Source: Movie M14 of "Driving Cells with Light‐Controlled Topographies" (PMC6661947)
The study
The authors make arrays of micropillars from a light-responsive azopolymer (pDR1M) on glass-bottom dishes, project patterned, polarised 532 nm laser light onto them through an inverted microscope to alter the surface topography, and study cultured cells on these substrates.

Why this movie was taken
It belongs to the tests of laser exposure with living cells already attached, including possible phototoxicity. The cells are probably MDA-MB-231 human breast cancer cells (cell line not confirmed for this file). Single panel, greyscale transmitted light, apparently bright field; no fluorescent marker is shown. The regular array of small dark marks is the micropillars, made with a 4 µm square cross-section and 1.3 µm height; the spacing used here is not stated. Laser dose, exposure time and polarisation direction for this movie are not given. The printed clock begins in minutes (0.000) and ends in hours (20.0), so frame spacing may not be constant. No scale bar is visible.

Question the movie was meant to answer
What happens to the pillars and to the attached cells during and after laser exposure, and do the cells show signs of damage?

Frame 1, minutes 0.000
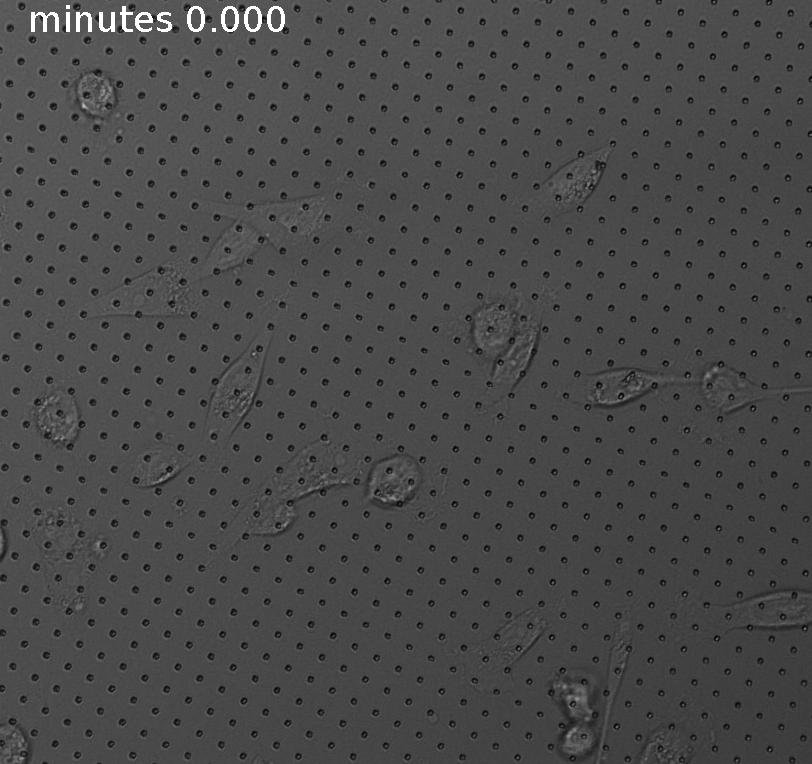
These sparse cells, probably MDA-MB-231 breast cancer cells, live by gripping and crawling. Integrins bind the protein layer adsorbed on the polymer, actin polymerisation pushes thin lamellae forward, and myosin contraction pulls the body up and peels off the rear. In this mesenchymal cell type, that cycle typically gives polarised, spindle shapes. The substrate can change too: in azopolymers, absorbed green light cycles azobenzene groups between trans and cis forms, and the material flows along the light's polarisation. The experiment asks whether pillars can be reshaped beneath attached cells without light, heat or reactive oxygen species injuring them. Injury might appear as retraction, blebbing, swelling or halted movement.

At the start most cells look attached and polarised. Spindle and triangular cells spread flat across several pillars, with smooth, taut edges that suggest contractile tension, and granules, probably vesicles and other organelles, cluster in their bodies. Two cells are joined by a long thin process, either a trailing tail or a bridge left from division. A few cells are rounded, which could mean weak attachment, mitosis or stress, and one bright, lumpy pair near the lower edge may already be unhealthy. The pillars remain compact and regularly spaced, with no visible elongation, providing the baseline for any later deformation.

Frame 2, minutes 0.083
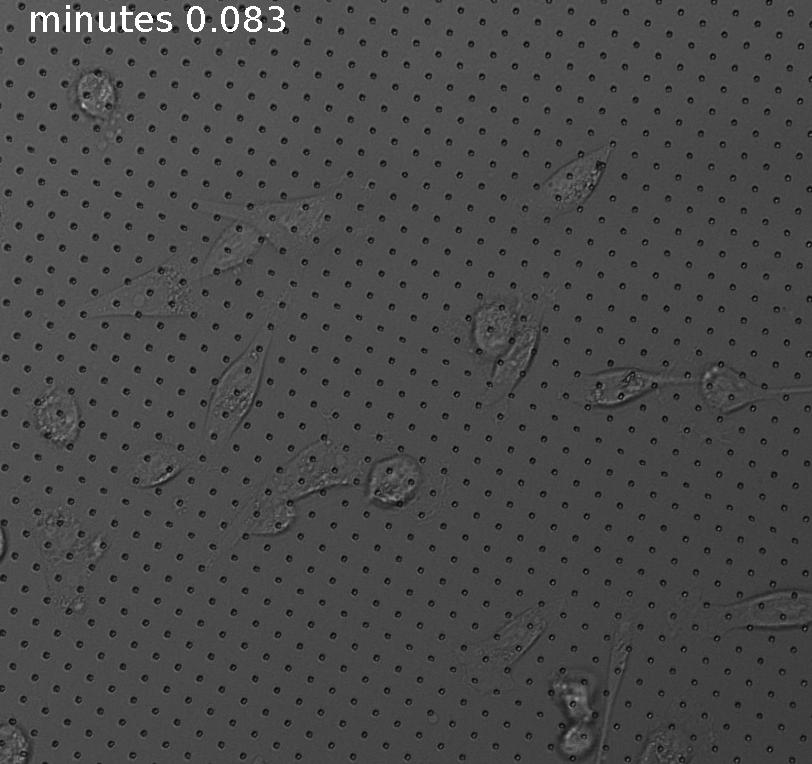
Over what the clock gives as five seconds, the cells hold their attachments and shapes. The spindle and triangular cells keep their taut edges, the joined cells keep their long process, and the rounded cells neither spread nor detach. This fits the pace of crawling: in mesenchymal cells, adhesion turnover and rear release usually take minutes, so almost no net movement is expected here. Granules and the faintest cell margins look slightly different, which could be organelle jostling or membrane ruffling, but a small focus shift would look the same.

No new blebbing, swelling or abrupt retraction is visible. That argues against immediate gross membrane damage if light has already arrived, but oxidative injury can take minutes to hours to show. The pillars remain compact, both under cells and on bare substrate, so the polymer has not visibly flowed; exposure may not have started, or the dose may still be too small.

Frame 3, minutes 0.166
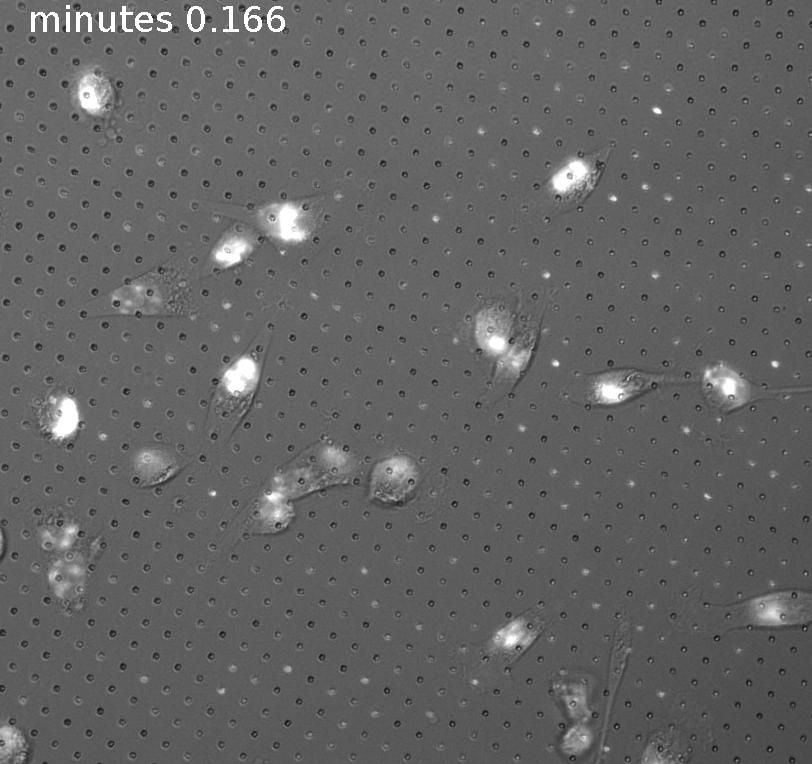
The cells have probably just been lit by the writing laser or another excitation source. Within about five seconds, strong light appears around most nuclei and in the thick cell bodies, while the thin processes stay faint. No cell could build that much material so quickly, so this is probably fluorescence or scattered light from contents already there. Organelles and vesicles packed beside the nucleus, holding an undeclared label or natural pigments such as flavins, could explain its clumpy distribution. Neighbouring cells differ greatly in brightness, as uneven loading or expression would produce, but this is not evidence of injury.

The cells keep their outlines, taut edges and joining process, with no clear blebbing, swelling or retraction, so adhesion and tension survive this first moment. Many pillars turn paler and some shine, including on bare substrate, so the polymer or adsorbed material also contributes light. The pillars keep their positions without clear elongation, so lasting polymer flow is not yet shown.

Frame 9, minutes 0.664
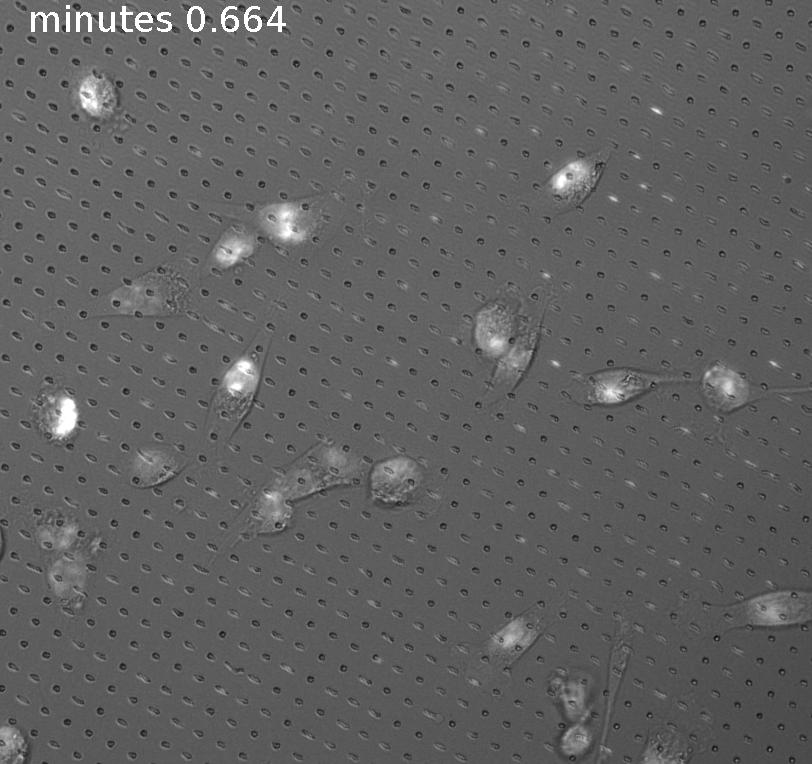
The polymer is now flowing beneath living cells. Over about 30 seconds, many pillars stretch from compact marks into ovals, and some into streaks, all along one diagonal axis, while their centres stay in the array. This fits azobenzene cycling that softens and drives the material along the light's polarisation. Stretching starts within seconds of the glow appearing and continues at a nearly steady pace through 0.66 minutes, so the polymer responds without an obvious lag. Pillars under cell bodies elongate too, so an attached cell does not block the light or hold the polymer in place. Other pillars stay compact, possibly because they received less light.

The glow in the cell bodies fades unevenly while the background barely changes. That favours fluorescence that is bleaching over scattered light, although bleaching can itself generate reactive oxygen species. Most cells nevertheless keep their outlines, processes and taut edges, so their adhesions tolerate the moving substrate for now. They do not realign with the streaks, which would require minutes to hours of adhesion and cytoskeletal turnover.

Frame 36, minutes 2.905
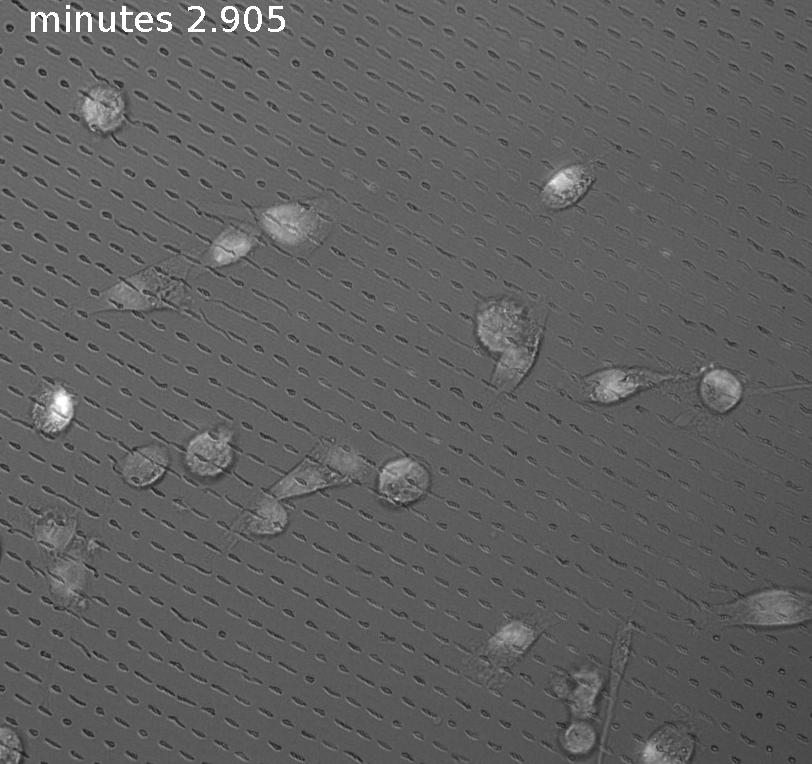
Several cells are now losing their grip as the polymer keeps flowing. The outer cell of the joined pair yields first: from about 1.3 minutes it draws in and rounds, and the process linking it to its partner becomes beaded. The clearest case is a bright spindle cell that still held its long shape at about 2.2 minutes. By 2.5 minutes it has collapsed into a sphere displaced toward its lower end. Recoil this fast is too quick for crawling. Adhesions at the upper end probably failed, and stored actomyosin tension pulled the body toward those still holding. Its left-hand neighbour and the upper-right cell shorten and round more gradually, while the triangular cells stay spread. Light-generated oxidants, calcium-driven contraction or polymer moving under the adhesions could each cause this. Rounding suggests stress but does not show death.

Many pillars that were compact at 0.66 minutes are now streaks, including under cells, and some join end to end, so those laggards needed more exposure, although stretching is slower than at first. The cells' glow keeps fading, consistent with continued bleaching; the surviving spread cells show no realignment with the streaks.

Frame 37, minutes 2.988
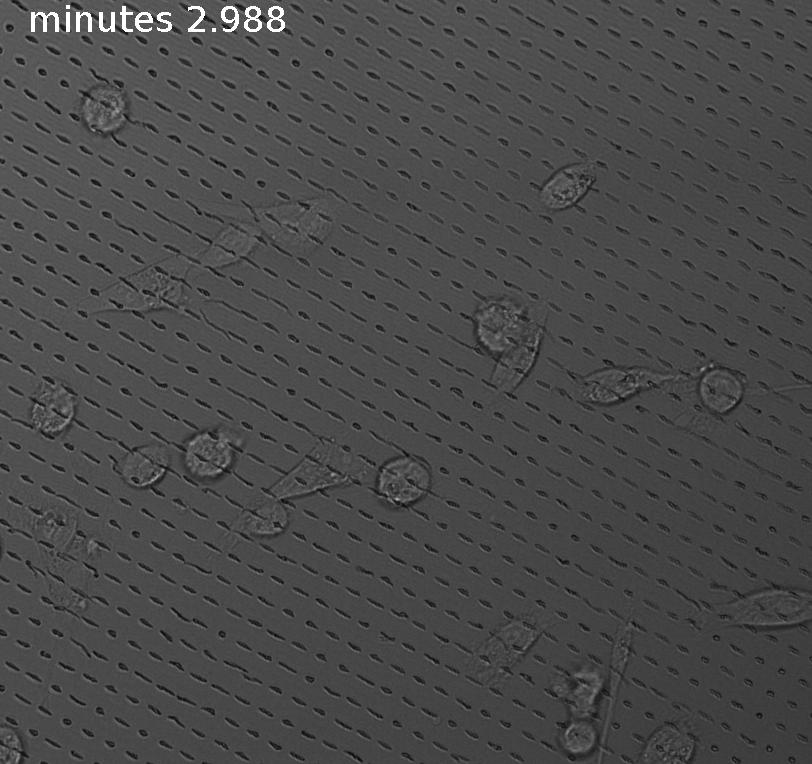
The exposure has probably just ended, after about 2.8 minutes. Within five seconds the glow disappears from every cell, dim or bright, and the background darkens too. Bleaching had faded the cells gradually and unevenly, and leakage from ruptured cells would not strike them all at once, so their contents were almost certainly emitting only while excited.

Without the glow, the flat cells prove better spread than their bright centres suggested: the triangular cells and the upper chain of cells keep thin lamellae, pointed processes and straight edges across the streaked pillars. Their adhesions and cortical tension have therefore outlasted the illumination. The rounded cells remain round, as expected, because respreading requires new adhesions and usually takes many minutes. No new collapse or blebbing appears.

The pillars keep their elongated shapes, consistent with azopolymer setting once the light stops driving flow. Oxidative damage already done could still emerge over the coming hours.

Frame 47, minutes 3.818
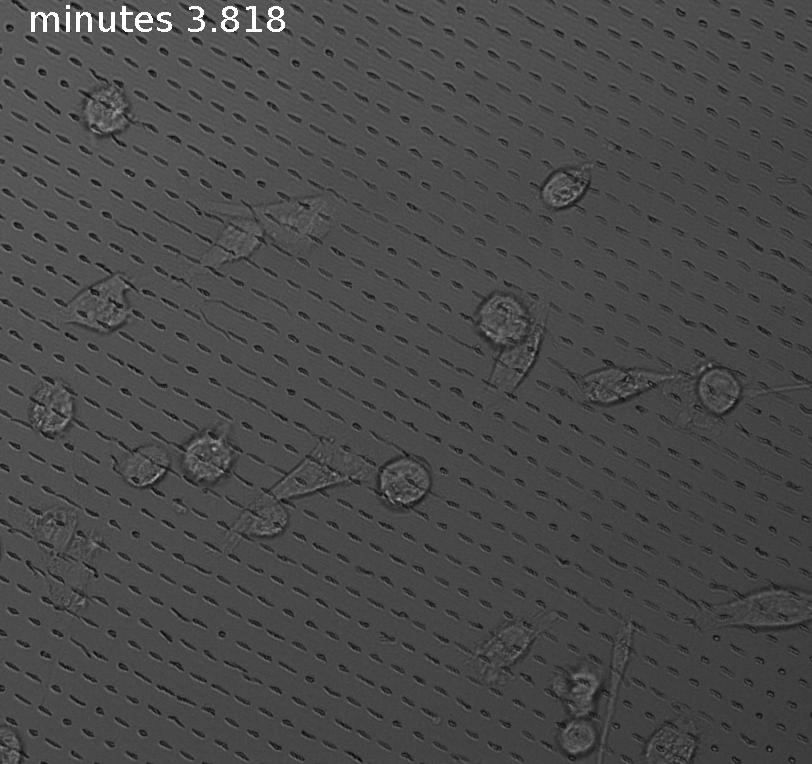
Adhesions are still failing after the light has gone off. The triangular cell at the outer end of the upper chain kept its shape until about 3.15 minutes. It then let go on the side facing its neighbour and drew its body toward its opposite tip, mostly within 25 seconds, before slowing into a compact, still tapered shape. It has separated from the chain, so my reading that this group's adhesions outlasted the light held only briefly.

The streaked pillars no longer visibly change, so ongoing polymer flow is unlikely to have pulled it free. More likely, oxidants or calcium released during exposure raised myosin contraction or weakened its adhesions, with a delay. Ordinary rear release could look similar, but the upper-right cell also shortens further and a flat cell near the bottom narrows. The rest of the chain and several spindle cells stay spread, so sensitivity varies. No cell clearly ruptures or respreads.

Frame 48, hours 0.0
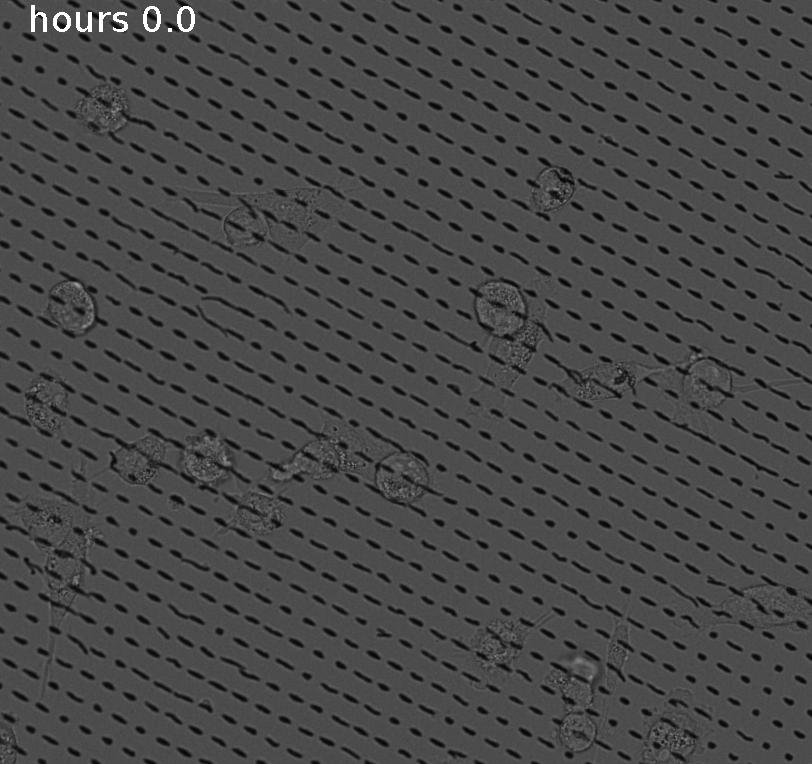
The delayed retraction has spread to cells that were still flat. The clock restarts here, so the gap is unknown, but it was long enough for the outer triangular cell that pulled away from the upper chain to round up completely. One of that chain's two remaining cells has rounded beside its still-spread neighbour. The triangular cell in the central group has drawn into a lumpy, granular body, and the spindle beside a rounded cell has shortened, leaving faint membrane where it had spread. Contraction is probably outpacing adhesion, with oxidative stress a plausible cause.

Several round cells have smooth, balloon-like outlines, which could mean swelling or blistering. The focus has changed, however, so their paleness and coarser granules cannot establish membrane rupture or death. Refocusing could also explain why the lower-left cells' long process is clearer. The large right-hand spindle remains spread, so damage is still uneven. The pillars look darker but keep their streaked shapes, indicating that the polymer has set.

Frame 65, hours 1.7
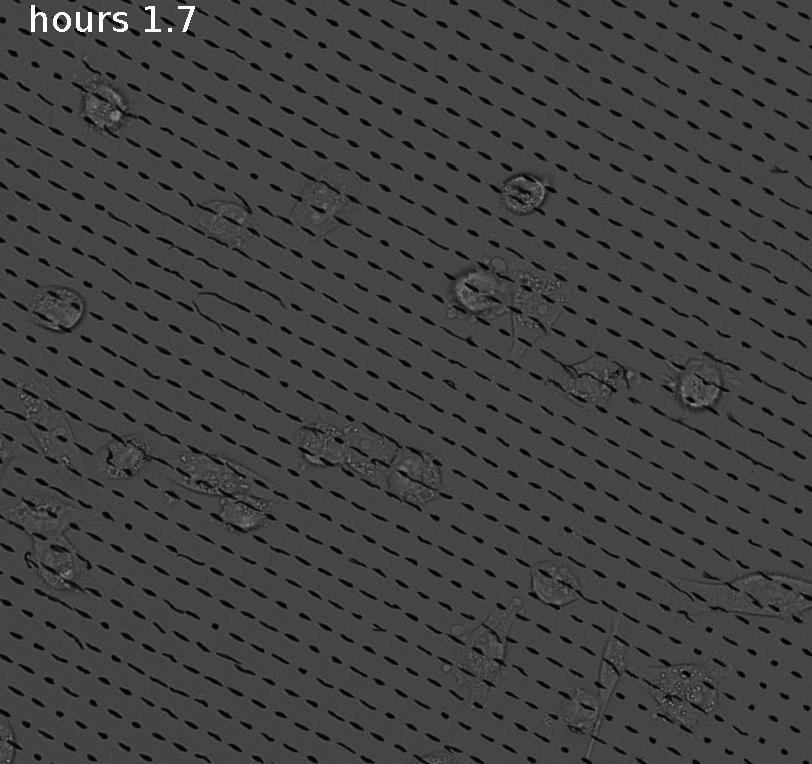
Many injured cells are now recovering, so the earlier rounding was, for them, a reversible loss of adhesion rather than death. A rounded cell in the left-hand row begins flattening by about 0.6 hours and is an elongated, spread cell by 0.9. The two cells of the bright, lumpy pair near the bottom also flatten, and by 1.1 hours they have moved apart with one thin process drawn out between them; that link is gone by 1.6, when the upper cell has rounded again. New integrin contacts and actin-driven protrusion probably explain this respreading, which needs working metabolism and intact membranes. The shortened central spindle recovers later, spreading into an angular shape.

Recovery is uneven. Its round neighbour becomes more compact, then surrounds itself with bulging blebs by 1.4 hours. The round cell to the right loses its long processes and contracts. Cortical contraction with weak membrane anchoring would produce such blebs; apoptosis is possible but unproven.

The polymer streaks persist. One respread cell lies roughly along them, but others point across, so contact guidance is not yet evident.

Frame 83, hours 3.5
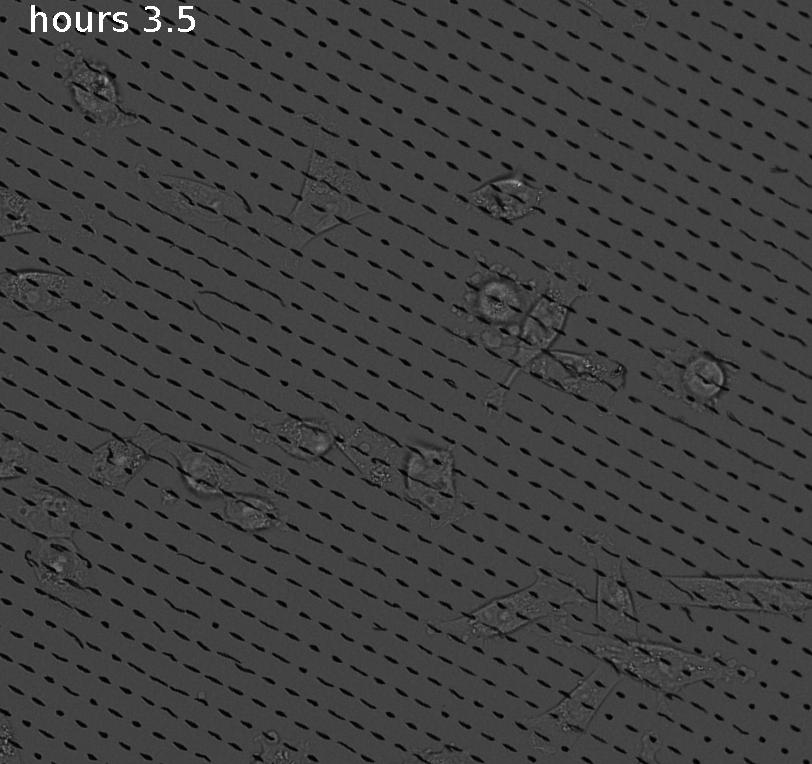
Recovery has spread to more cells, and many have gone beyond reattaching to polarising and crawling. The round cell near the left margin flattens from about 2.6 hours and travels outward as an elongated cell. The round cell in the upper middle holds out longer, spreading into a lens shape only by 3.5 hours. In the lower-right group, a rounded cell becomes triangular and another cell narrows into a spindle, as expected if new adhesions now carry traction from actin protrusion and myosin contraction.

Grip is not yet stable in every cell. The cell in the left-hand row that had respread is a sphere at 2.1 hours, spread by 2.5, spherical again at 2.9 and spread again by 3.5. Two such cycles with no daughters make a repeated imbalance between contraction and adhesion likelier than mitosis.

The blebbing cell keeps its blebs without visibly fragmenting, which suggests sustained cortical stress but cannot exclude slow death; the round cell to its right also fails to respread. Cells still point both along and across the unchanged streaks, so guidance remains weak or delayed.

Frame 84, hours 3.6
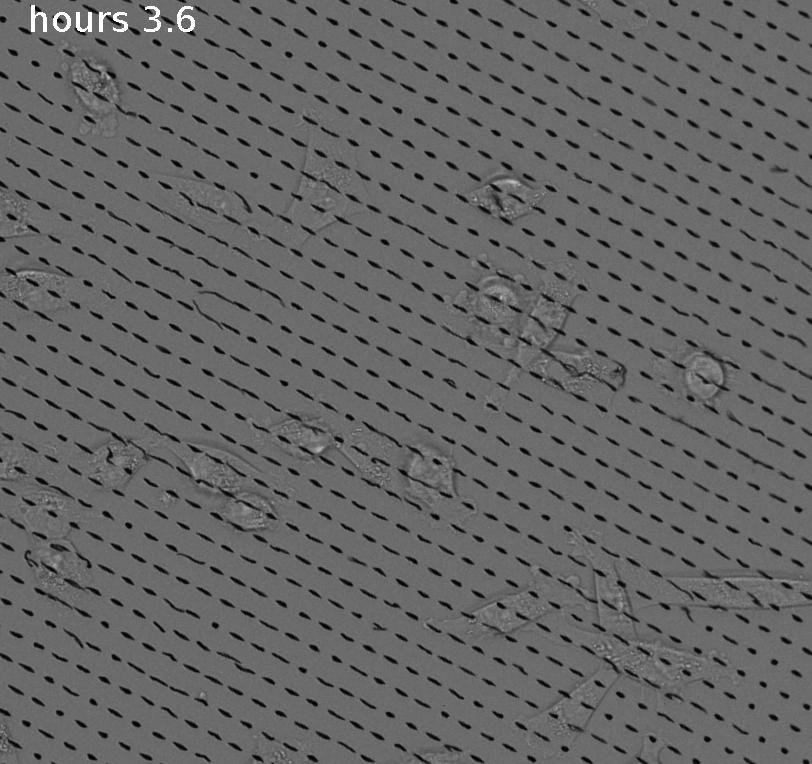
The respread cells are still adjusting their grip, mainly at their edges rather than by moving their bodies, as expected over about six minutes. In the left-hand row, the middle cell loses its steep, thick lower edge and its faint upper margin reaches farther along the substrate, so it is probably still flattening as actin pushes out a lamella. The vertical spindle in the lower-right group now has a ragged, branched tip, and the triangular cell above has a frilled one. Both look like protrusive edges, though the brighter illumination also alters how visible thin membrane is.

Not every edge is advancing. The upper-left cell has narrowed and gathered bulges at its lower end, which suggests local contraction or blebbing. The blebbing cell's bulges have changed arrangement. Such turnover usually requires active actomyosin, so it slightly favours a stressed but living cell. Its round neighbour stays round.

The streaks, including hooked ones beside cells, keep their shapes, so cell traction is not visibly remodelling the set polymer.

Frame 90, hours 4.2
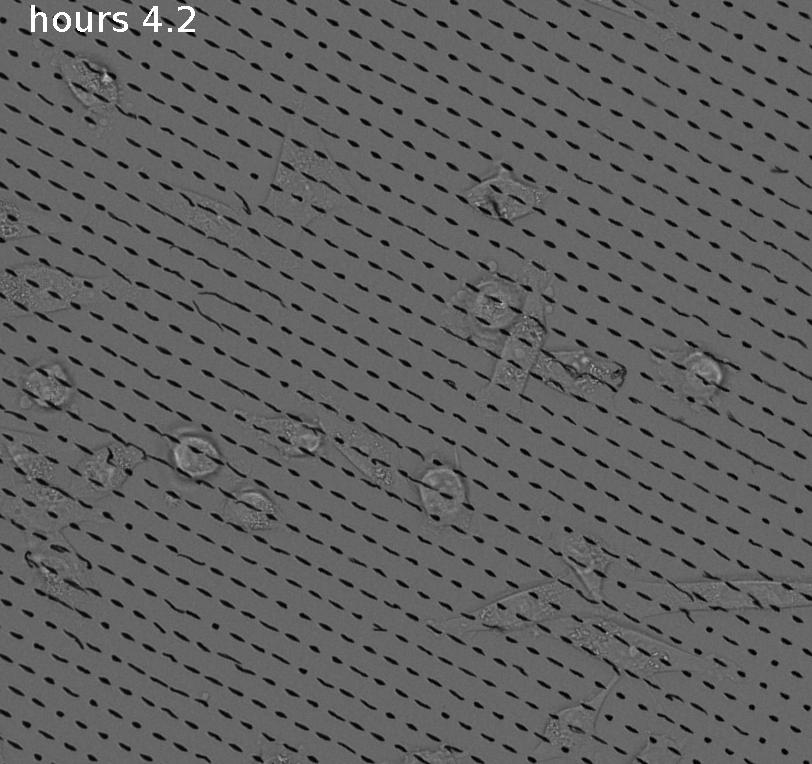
Recovery remains unstable: some cells strengthen their grip while others abruptly lose it. The middle cell of the left-hand row keeps flattening until 3.8 hours, then becomes a sphere by 3.9, puts out bulges beside itself at 4.0 and is smooth again by 4.2. So the flattening I described did not last. Contraction overpowering adhesion, with brief blebbing, would explain this, but entry into mitosis could look similar and no daughters appear. The row's rightmost cell rounds more slowly.

Meanwhile a rounded, blebbed cell enters from the left margin and moves inward about one pillar spacing per six minutes, slowing, perhaps drawn toward adhesions at its front or only loosely attached.

The upper-middle lens cell flattens further. Beside the persistently blebbing cell, its neighbour shifts its body down into a process that widens, consistent with coordinated protrusion and contraction. In the lower-right group, the vertical spindle withdraws its lower end. Neither these movements nor the unchanged streaks show clear guidance.

